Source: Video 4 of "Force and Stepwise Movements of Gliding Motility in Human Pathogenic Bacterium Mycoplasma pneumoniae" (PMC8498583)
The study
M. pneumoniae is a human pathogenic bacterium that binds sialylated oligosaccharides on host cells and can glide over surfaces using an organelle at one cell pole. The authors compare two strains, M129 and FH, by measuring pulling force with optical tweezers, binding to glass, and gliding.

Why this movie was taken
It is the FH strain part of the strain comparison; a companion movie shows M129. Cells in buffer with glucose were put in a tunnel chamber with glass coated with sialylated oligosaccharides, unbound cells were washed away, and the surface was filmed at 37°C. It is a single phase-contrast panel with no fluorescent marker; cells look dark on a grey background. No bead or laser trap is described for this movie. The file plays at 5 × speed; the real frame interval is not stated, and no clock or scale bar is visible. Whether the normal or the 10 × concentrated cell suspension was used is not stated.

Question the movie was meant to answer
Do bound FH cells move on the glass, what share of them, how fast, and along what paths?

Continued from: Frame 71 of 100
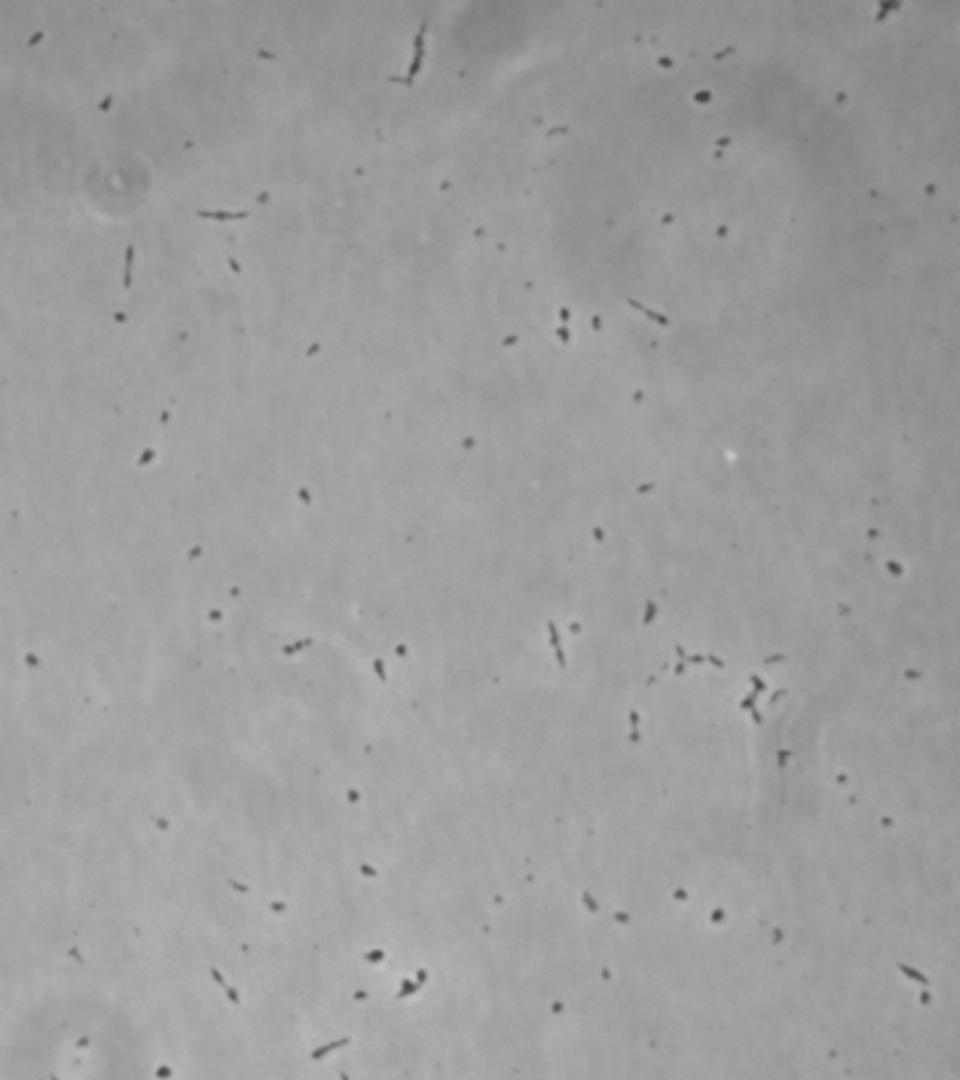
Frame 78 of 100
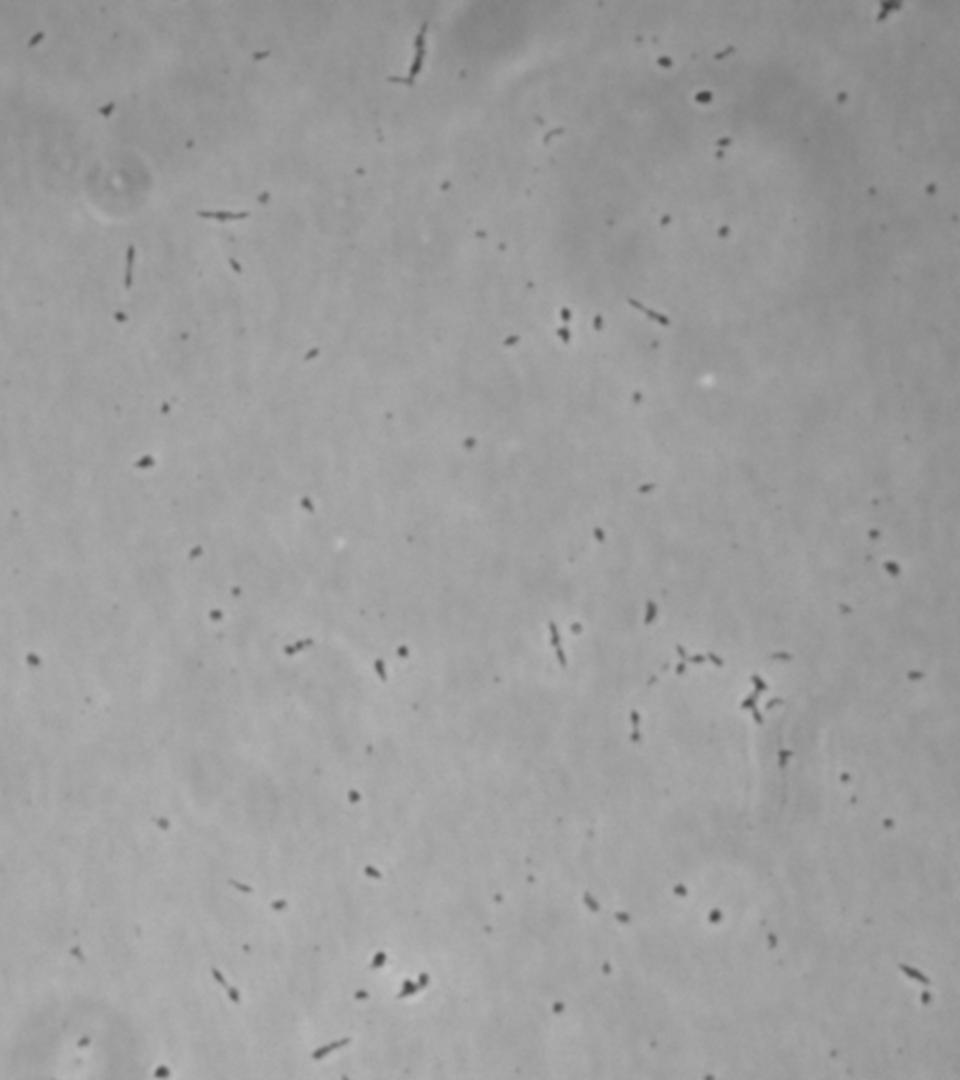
FH cells continue their slow gliding, with the share of movers still a minority. Several isolated cells advance by about half a body length or less in unrelated directions. One tapered cell again moves toward its thin end, as expected if the organelle there does the pulling.

Steering is at least as prominent as travel. A dense cell beside the small clump swings from nearly flat to steep, while another isolated cell turns the opposite way, each with little displacement. Probably the pole takes new sialic acid holds while the rear stays attached. Two slender cells, one of them beside the branched group, bend more strongly as they shift. Without a cell wall, the thin body can flex when one part pulls and another lags.

The two pieces of the snapped rod now take turns. The one that had reached the small three-armed group stalls against it, while the other, almost still before, moves outward by nearly half a body length and arches as it goes. A pause followed by renewed travel so long after the break cannot be recoil, so this piece too has a working motor. The other long and branched forms hold.

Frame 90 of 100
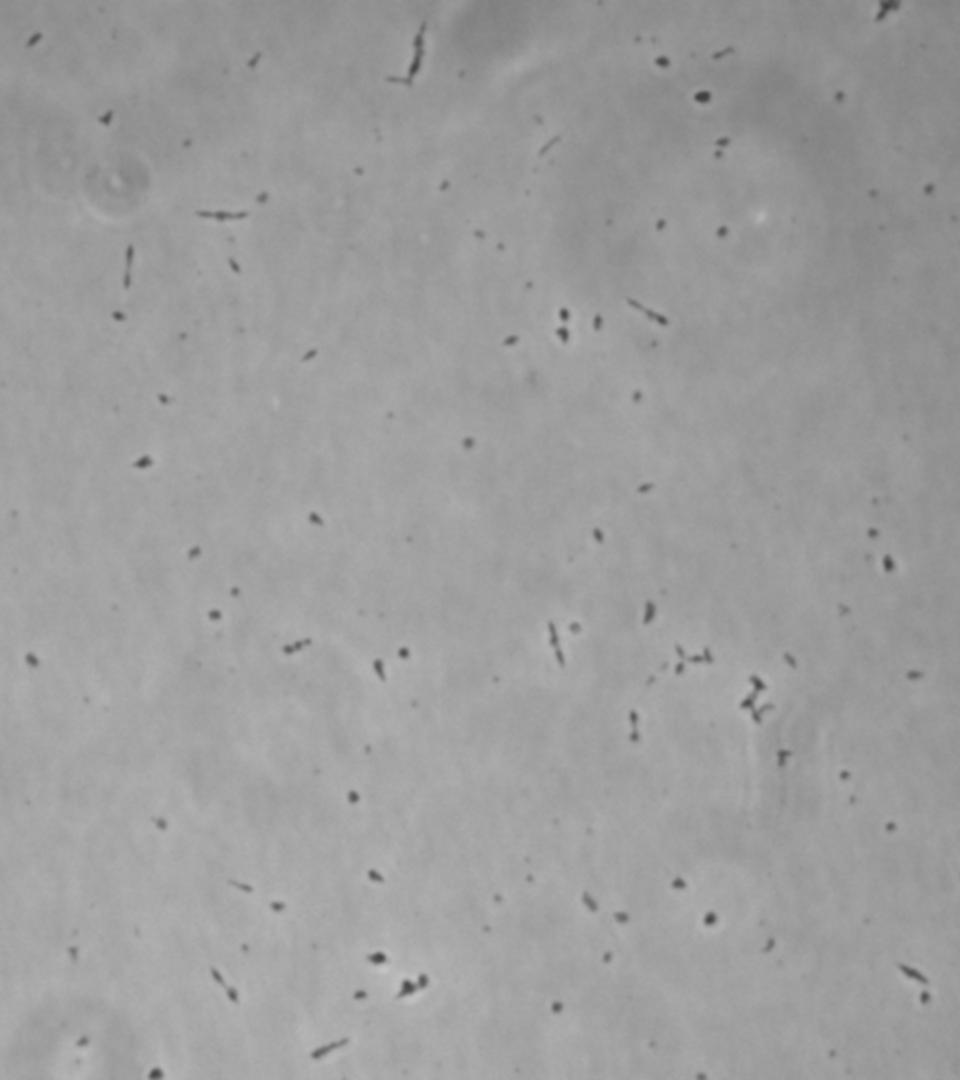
A minority of FH cells keep gliding, and their bends and turns now prove reversible. The isolated slender cell that had been bending straightens early in the interval as it shifts, then holds its new line. Probably a lagging part let go or the pulling pole drew the body taut, which suits a wall-less cell with flexible ends. The dense cell beside the small clump, which had swung steep, swings back to nearly flat almost in place. Such back-and-forth pivoting, probably about a held rear, uses traction without gaining distance.

The clearest traveller advances gradually by about one body length, roughly along its long axis, as expected of many small adhesin pulls. Near the branched group, the curved cell moves into contact with one of its arms.

The pieces of the snapped rod part further. One joins the small three-armed group by about frame 84 and then swings from nearly in line to upright against it, so contact stops its travel but not its turning. The other glides on outward by more than half a body length and turns steeper, still working alone.

The longest forms still hold, and most cells remain anchored.

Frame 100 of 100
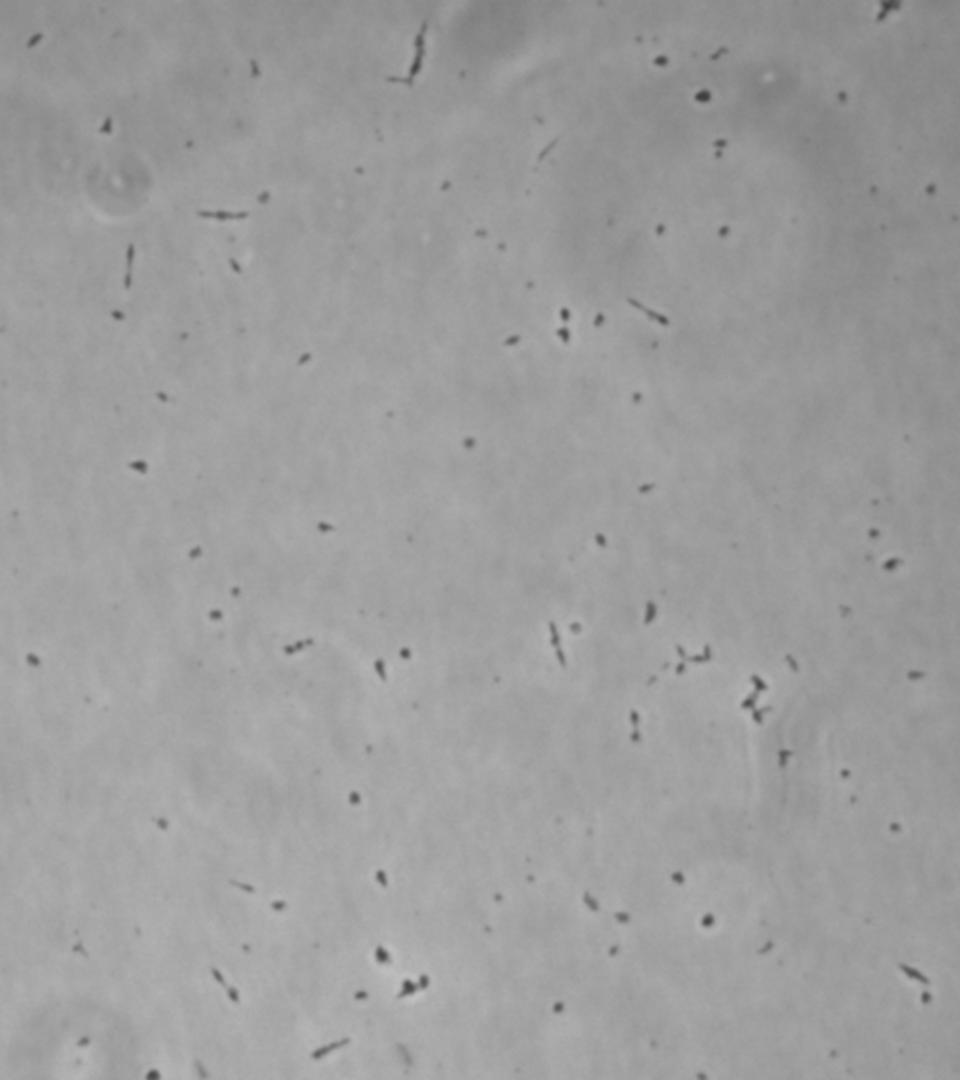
FH cells are still gliding at the end of the movie, so their motors show no obvious running down, but movers remain a minority. The clearest traveller, an isolated tapered cell, advances by about two-thirds of a body length, flattening its angle as it goes. Another tapered cell, dense end first, is close to completing a tight circle that leaves it near its starting point. The dense cell beside the small clump swings from nearly flat back to steep early on, repeating its earlier reversal almost in place. Another cell turns from steep to nearly flat late in the interval. Probably the polar adhesins keep taking new sialic acid holds around a rear that stays attached.

Two faint slender bodies appear near the clump and the nearby long form. The first changes its angle from frame to frame, so it is tumbling in the fluid rather than bound; the second appears too late to judge.

The long and branched forms hold, consistent with opposed pulls or extra adhesion. Overall, most bound FH cells stay put, and those that glide cover short distances along mostly gently curved paths. Absolute speed would need a timescale and a scale bar.

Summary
*M. pneumoniae* FH cells bind sialylated glass through adhesins that, from other work, cluster on a polar organelle. Repeated binding, pulling and release there probably drags the cell forward. Most cells stay where they bound from frame 1 to 100, while scattered neighbours glide in unrelated directions, so flow cannot explain the movement. The tapered end leads in only about half of the movers with a readable shape; in the rest the dense end goes first, so the thin end is probably a tail in some cells. Each interval brings about one body length or less, but steps accumulate. Turning, pivoting and reversible bending change headings.

At frame 7 a Y-shaped group rearranges into a rod, which then stays whole, and a separate piece. Two cells that met by frame 17 part again by frame 31. A different two-body rod, present from the start beside the branched group, splits at about frame 47. Its pieces keep separating; one joins the neighbouring small group by frame 84 and turns upright there. One faint cell comes loose at about frame 35, tumbles and disappears. Cells still glide at frame 100, so the motors show no obvious running down.

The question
The movie answers it largely, except for absolute speed. Of about 85 bodies tracked, 34–39 move (roughly 40–45%, depending on how partial tracks and pivoting cells are counted); the rest stay within about a tenth of a body length. Over the movie 24 gain more than one body length, 13 more than two, and the farthest about five. A typical mover covers about a fifth of a body length per 10 frames; micrometres per second need the frame interval and a scale. Most paths are gently curved, with net travel about 0.87 of path length, but a few cells pivot or wander and one nearly closes a circle. In the companion M129 movie the same tracking finds 70–80% moving, at about two to three times the step per frame. If both movies share frame interval and magnification, FH has fewer and slower gliders.

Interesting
First, the split rod's pieces keep moving apart from frame 52 to 100, one pausing and then setting off again, which recoil cannot explain. Gliding may help daughters finish separating. I am confident of the parting, but not that they are daughters. Labelling the organelle and DNA, and following divisions in non-gliding mutants, would test this.

Second, most long and multi-bodied forms hold position throughout. Opposed organelles or extra adhesion could stall them. The immobility is clear, its cause unknown. Counting labelled organelles per form, and adding free sialyllactose to weaken binding, would separate these ideas.

Third, contact has different outcomes. Two touching cells part by frame 31, but one glider touches the small clump by about frame 66, settles by 78 and barely moves afterwards, and a rod piece and a curved cell also stay with the groups they reach. Cell–cell adhesion may capture gliders and seed microcolonies. I am moderately sure they stopped, less sure why, since isolated cells also pause. Tracking pauses after many contacts against pauses of isolated cells, at several densities, would test this.

